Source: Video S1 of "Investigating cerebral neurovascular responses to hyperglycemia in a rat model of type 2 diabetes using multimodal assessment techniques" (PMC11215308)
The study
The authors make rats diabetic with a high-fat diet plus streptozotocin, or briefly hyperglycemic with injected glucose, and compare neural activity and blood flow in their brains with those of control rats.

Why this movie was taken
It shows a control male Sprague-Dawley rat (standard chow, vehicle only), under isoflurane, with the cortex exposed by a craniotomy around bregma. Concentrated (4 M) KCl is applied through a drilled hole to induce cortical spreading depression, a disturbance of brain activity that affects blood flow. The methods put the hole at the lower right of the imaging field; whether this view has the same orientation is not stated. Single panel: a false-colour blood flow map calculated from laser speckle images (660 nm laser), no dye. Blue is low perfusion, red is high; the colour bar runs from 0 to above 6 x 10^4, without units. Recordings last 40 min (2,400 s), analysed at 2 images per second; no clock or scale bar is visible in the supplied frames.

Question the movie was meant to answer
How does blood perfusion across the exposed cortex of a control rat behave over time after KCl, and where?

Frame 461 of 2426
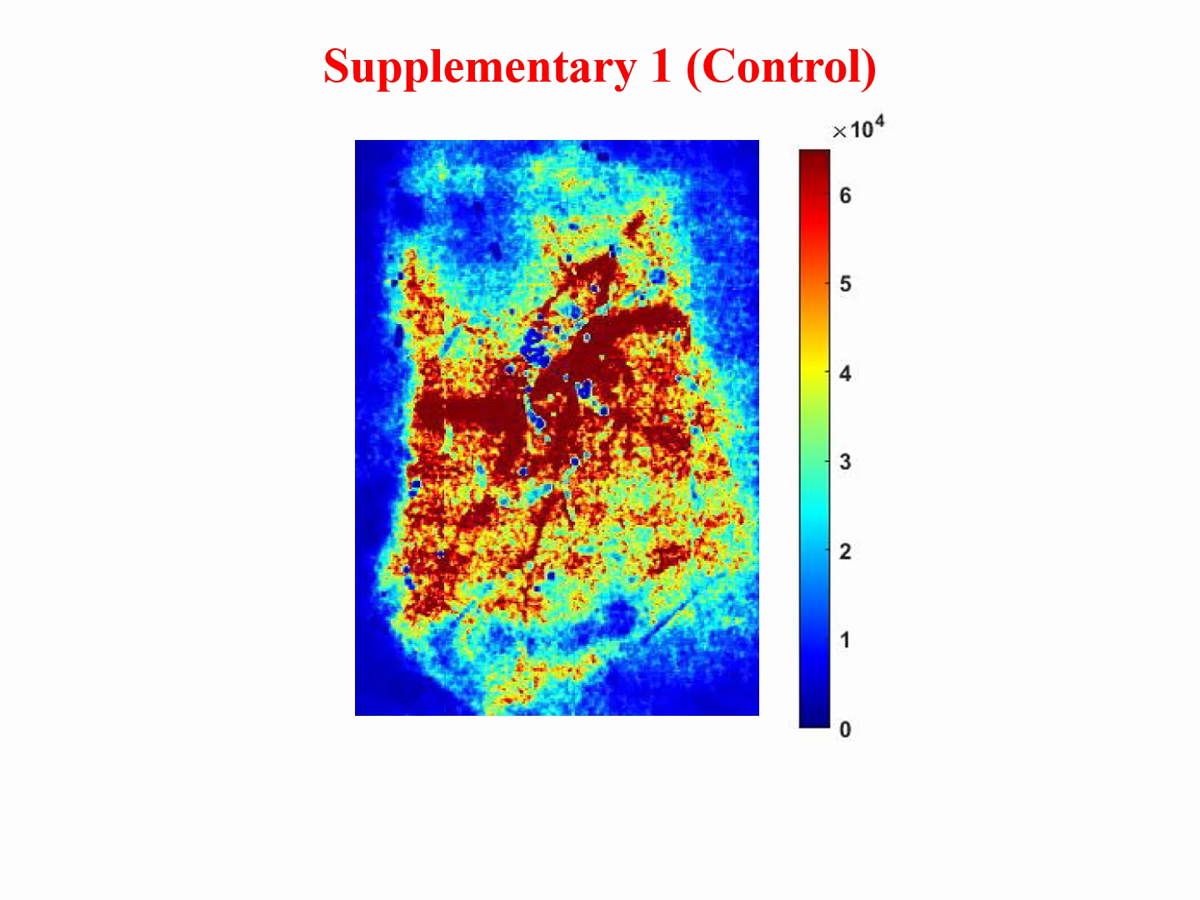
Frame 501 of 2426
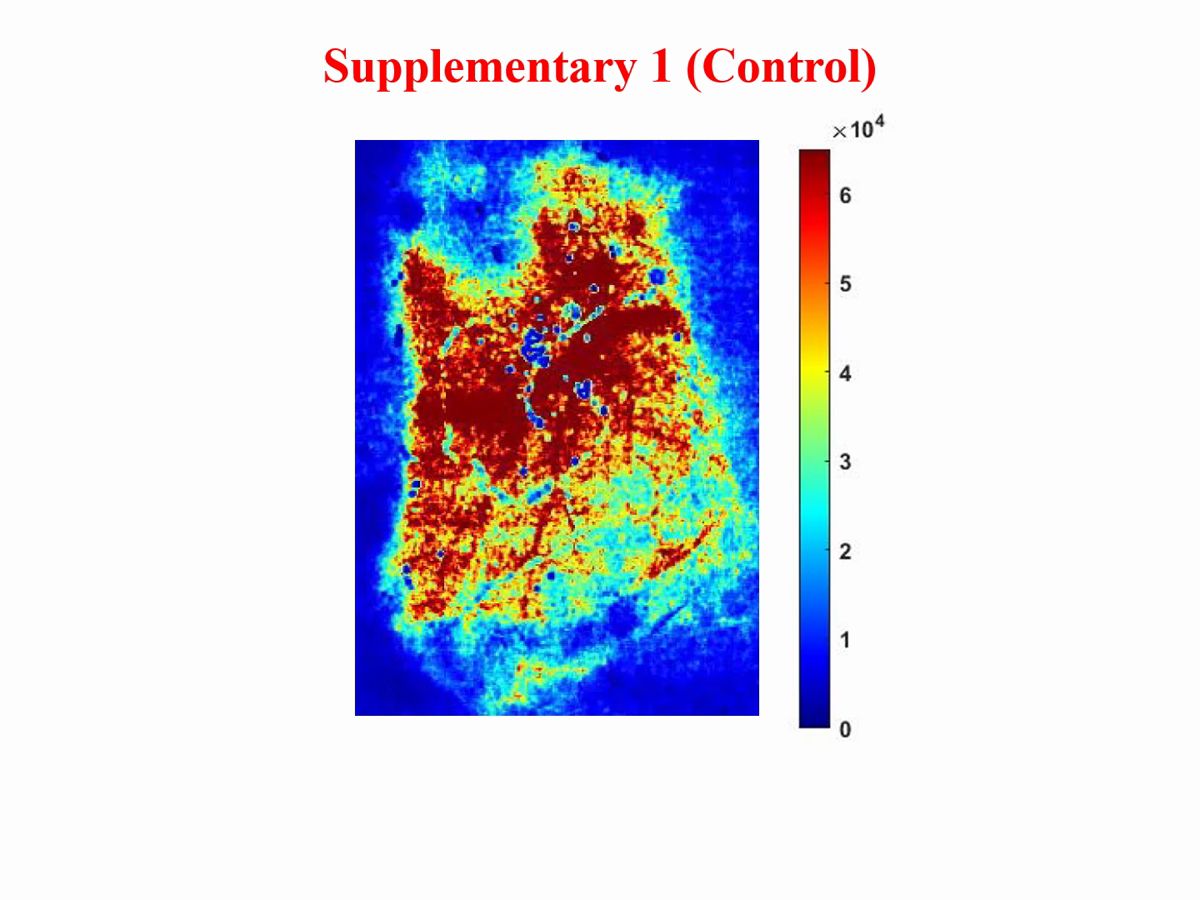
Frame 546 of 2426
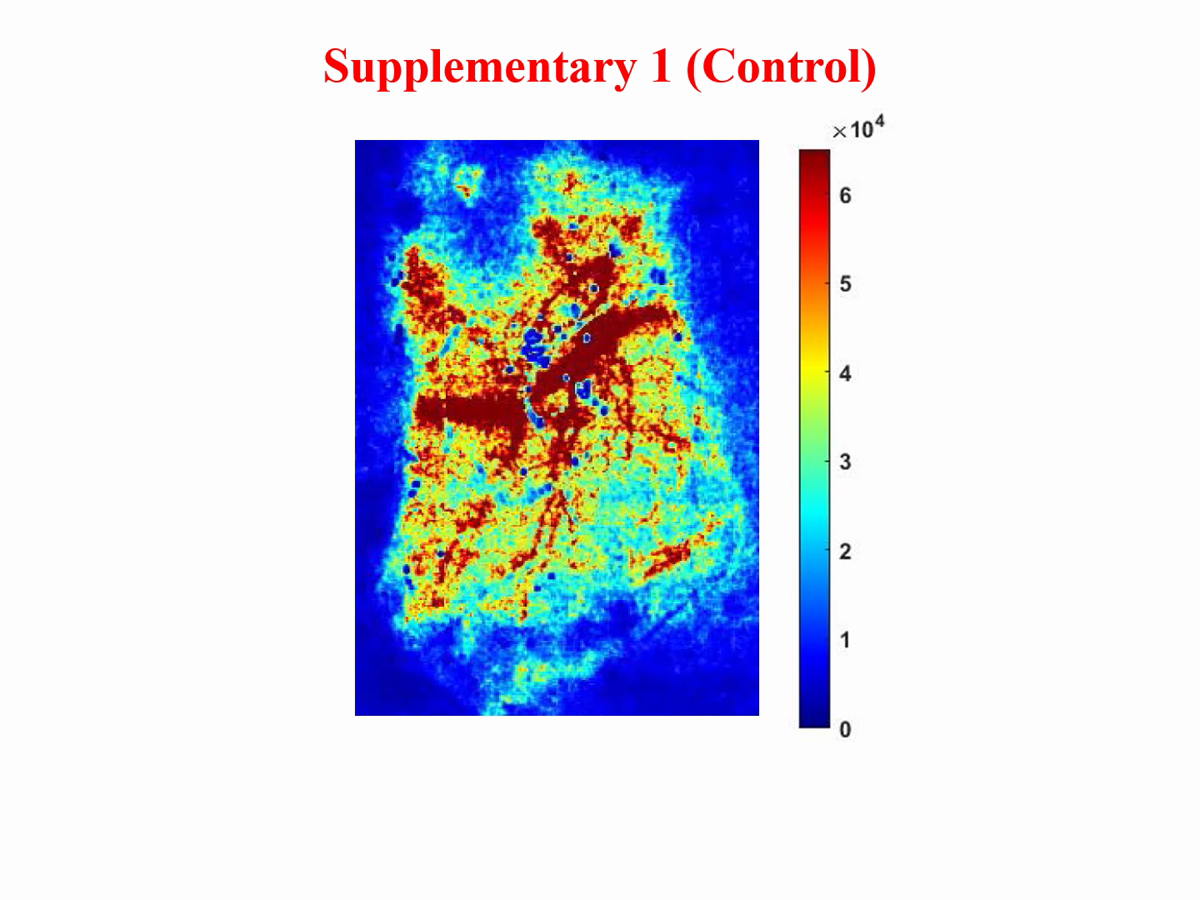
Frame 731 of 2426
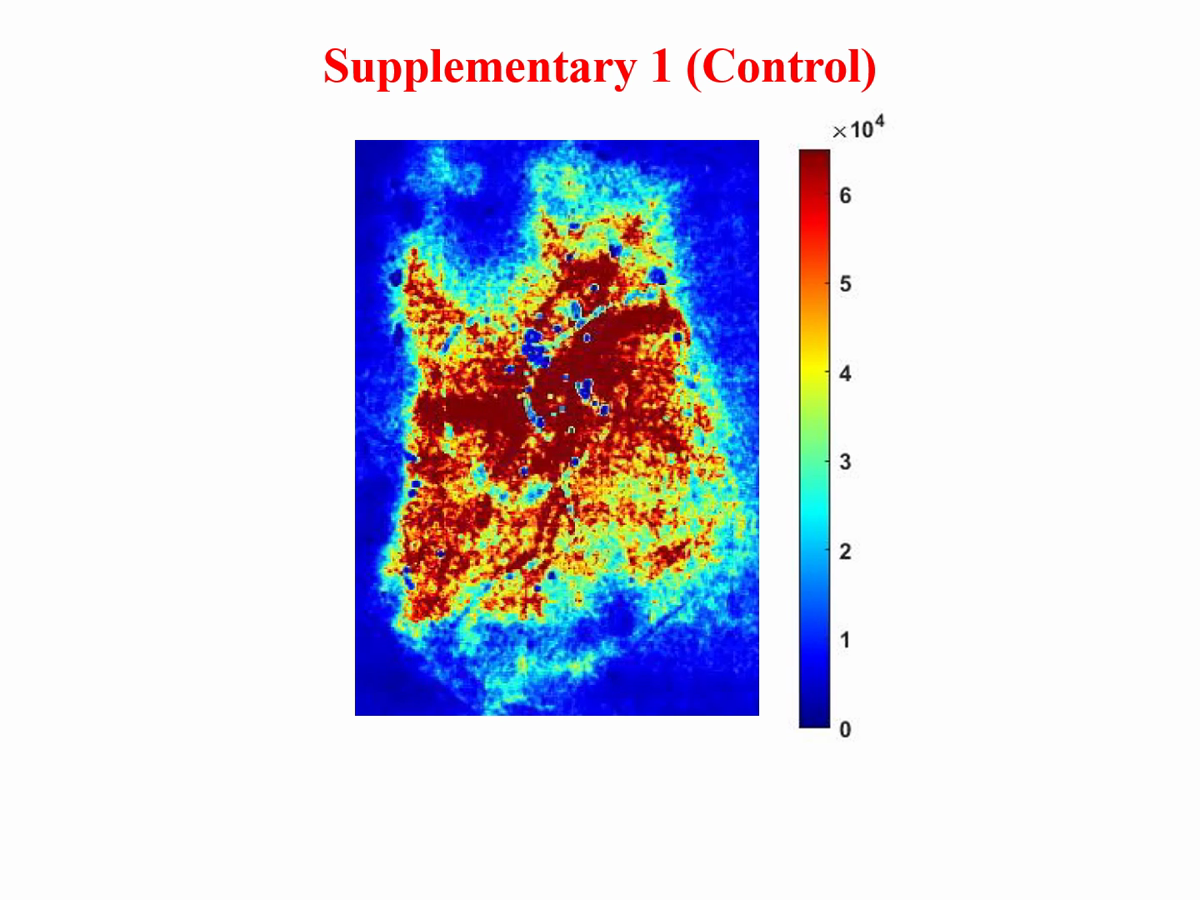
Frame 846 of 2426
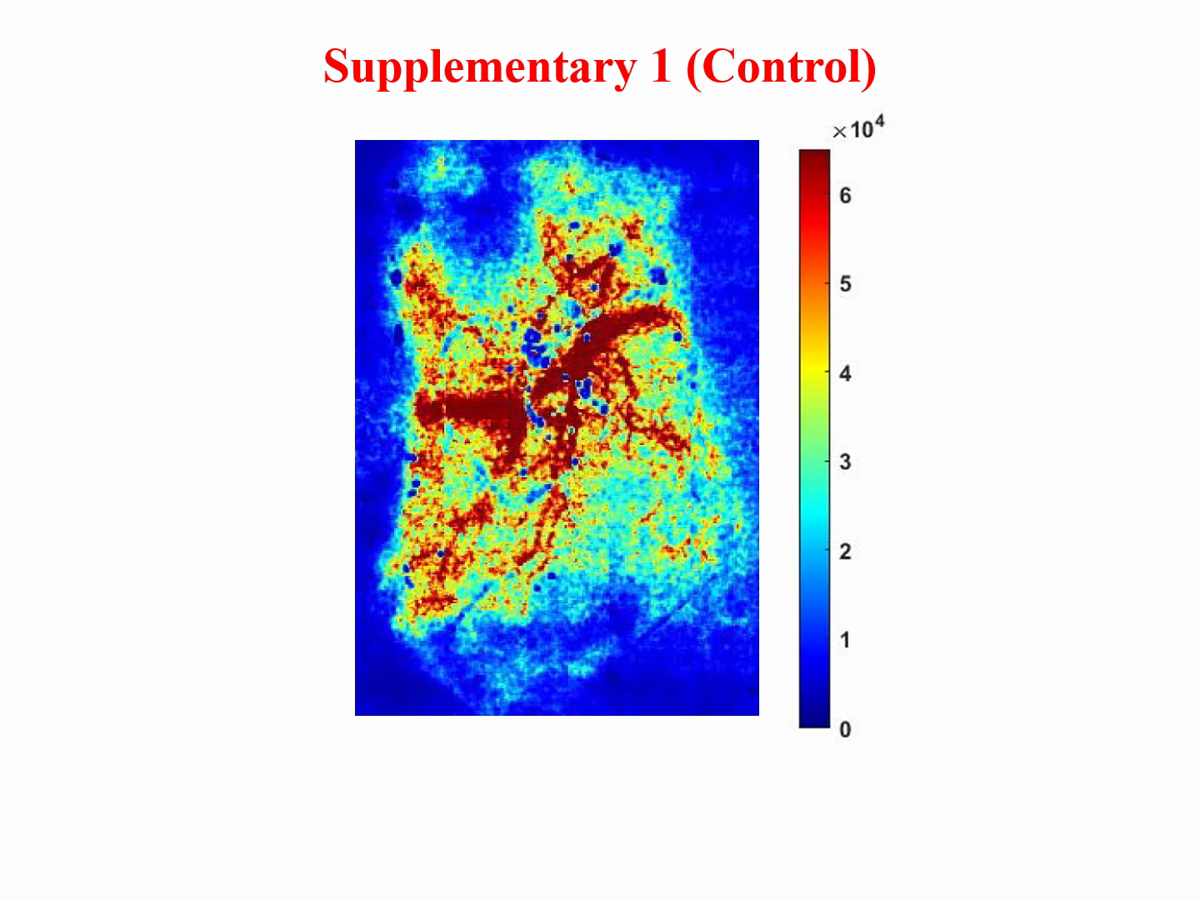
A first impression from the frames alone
Tissue beside the possible KCl hole loses its flow signal during the second surge and never regains it. Seen: the strip reads about 3-5 from frame 1 through the first surge, is still fairly high at 461-485, fades through 501-623, and reads about 2 or less from 731 to the end. It does not brighten clearly in surges 3-6, although cortex a short distance away does. The low-reading zone around the dark spot also looks wider late (for example 1591 and 2421) than at the start. Established: very high extracellular K+ can constrict arterioles and injure tissue. Inference: sustained K+ constriction, local injury or oedema near the source. Pooled fluid, or a change of optics over bone or dura, could give the same loss, and the strip may not be cortex at all.

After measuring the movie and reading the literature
Window-edge strip loses flow signal; cause unproven
In one control rat, a strip at the lower edge of the brain window loses about half its blood-flow signal and most of its response after the first two waves of spreading depression, but whether blood flow really fell or the strip was merely covered by fluid or blood cannot be told from this movie.

The cause of this loss cannot be settled here: raw reflectance, vessel diameters, a saline control and histology are all missing, and each condition is shown by one rat.

What is seen is largely as the first reader described. Potassium chloride at one corner sets off six surges of blood flow. In the control rat, a strip along the lower rim takes part in the first, rising from 2.8 to 4.1, then sinks to 1.2. Its response to 4 of 6 surges is only 0.10-0.17, against 0.97-1.26 in cortex just above. The decline begins after the first surge and is below baseline by frame 416, before the second; late in the movie it recovers a little, to 1.7. Part of its second brightening is artefact, because bone brightens too. Drift is negligible.

If potassium were injuring tissue outward from its source, loss should follow distance from it. Loss time is unrelated to distance from the dark spot (rho 0.07) or the wave origin (0.02), and is earliest at the outer lower edge (rho -0.34). The same test finds a strong inward front in the diabetic rat (rho -0.80 in the upper rows), so it can detect one. A vessel near the wave origin answers all six surges.

Signal also disappears elsewhere. In the control rat, the far upper-left corner drops after the first surge and steps down again later. In the rat with acute hyperglycemia, a dark patch hides a length of vessel, then withdraws; the early pattern returns (correlation -0.05 rising to 0.80), with a normal surge response. In the diabetic rat a sharp edge creeps over tissue and vessels alike. These look like fluid or blood over the surface, though temporary loss of flow is not excluded.

One result goes against extending that to the strip: it fades over about 315 frames, the other patches over 20-75. A slow seep or drying would fit, but so would gradual constriction or injury, and extended strong potassium chloride is cited as killing tissue locally (PMC7393358). I put a surface or optical change at about 50%, true hypoperfusion or injury at about 35%.

Figure 5B prints the loss: the strip is blue from 755 s on, without comment in the passages found. What remains is a caution about reading window edges in three speckle movies, not a finding about potassium. Reflectance images from the same recording would decide it.

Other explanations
1. Real local hypoperfusion or injury from concentrated KCl (about 35%). FOR: gradual fall; the strip is viable at first (surge 1 arrives at about 91) and both level and response fail; local necrosis after extended high-molar KCl is cited in PMC7393358. AGAINST: no gradient from the spot or the wave origin; the vessel near the earliest flow rise (x 100, y 125, frame 66) responds in 6 of 6 surges; the spot is not shown to be the hole; late partial rise.
2. Long-lasting oligemia after spreading depression (about 5%). FOR: established phenomenon. AGAINST: both cortex regions compared remain above baseline and keep responding.
3. Drift, local focus or display scaling (about 10%). AGAINST: drift at most 0.6 bin, bone level steady at about 0.5 apart from surge 2. A slow local focus change at the rim is not excluded.

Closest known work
Nearest: PMC7393358 (opened in passages): mouse, 1 M KCl in a burr hole for up to 1 h, laser speckle. Same: repeated waves from continuous KCl; discussion cites local neuroglial necrosis after extended high-molar KCl and suggests the trigger point shifts to the periphery of the hole. Differs: mouse, thinned skull, and no map of lasting flow loss beside the hole in the passages read. Left as new, if the loss were real: only its live time course in one rat.
PMC10757627 (passages): focal KCl with NaCl sham in mice; allows for injury at the initiation site; no flow time course there in the passages read.
PMC6856663 (passages): rat, 1 M KCl at the corner of a window; no persistent loss at the KCl site in the passages read.
PMC10454766, PMC9714680, PMC11127172: search openings only. PMC6619145: not in the open collection. The one search for fluid or blood over cortex in laser speckle found no matching paper.

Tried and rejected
Drift as cause: rejected. Global dimming: rejected, cortex rises and bone is flat. Loss spreading out from the dark spot or the wave origin: not supported (rho 0.07 and 0.02), with a positive control in HFD/STZ. Loss beginning at surge 2: rejected. Loss unique to the KCl side: rejected, the upper-left corner also loses signal. The strip having the same fast kinetics as the cover-like patches: tested and failed, 315 frames against 20-75; this counts against my leading reading. A vessel right of the spot that dips before several surges, and also near 1380, recovers; not pursued.

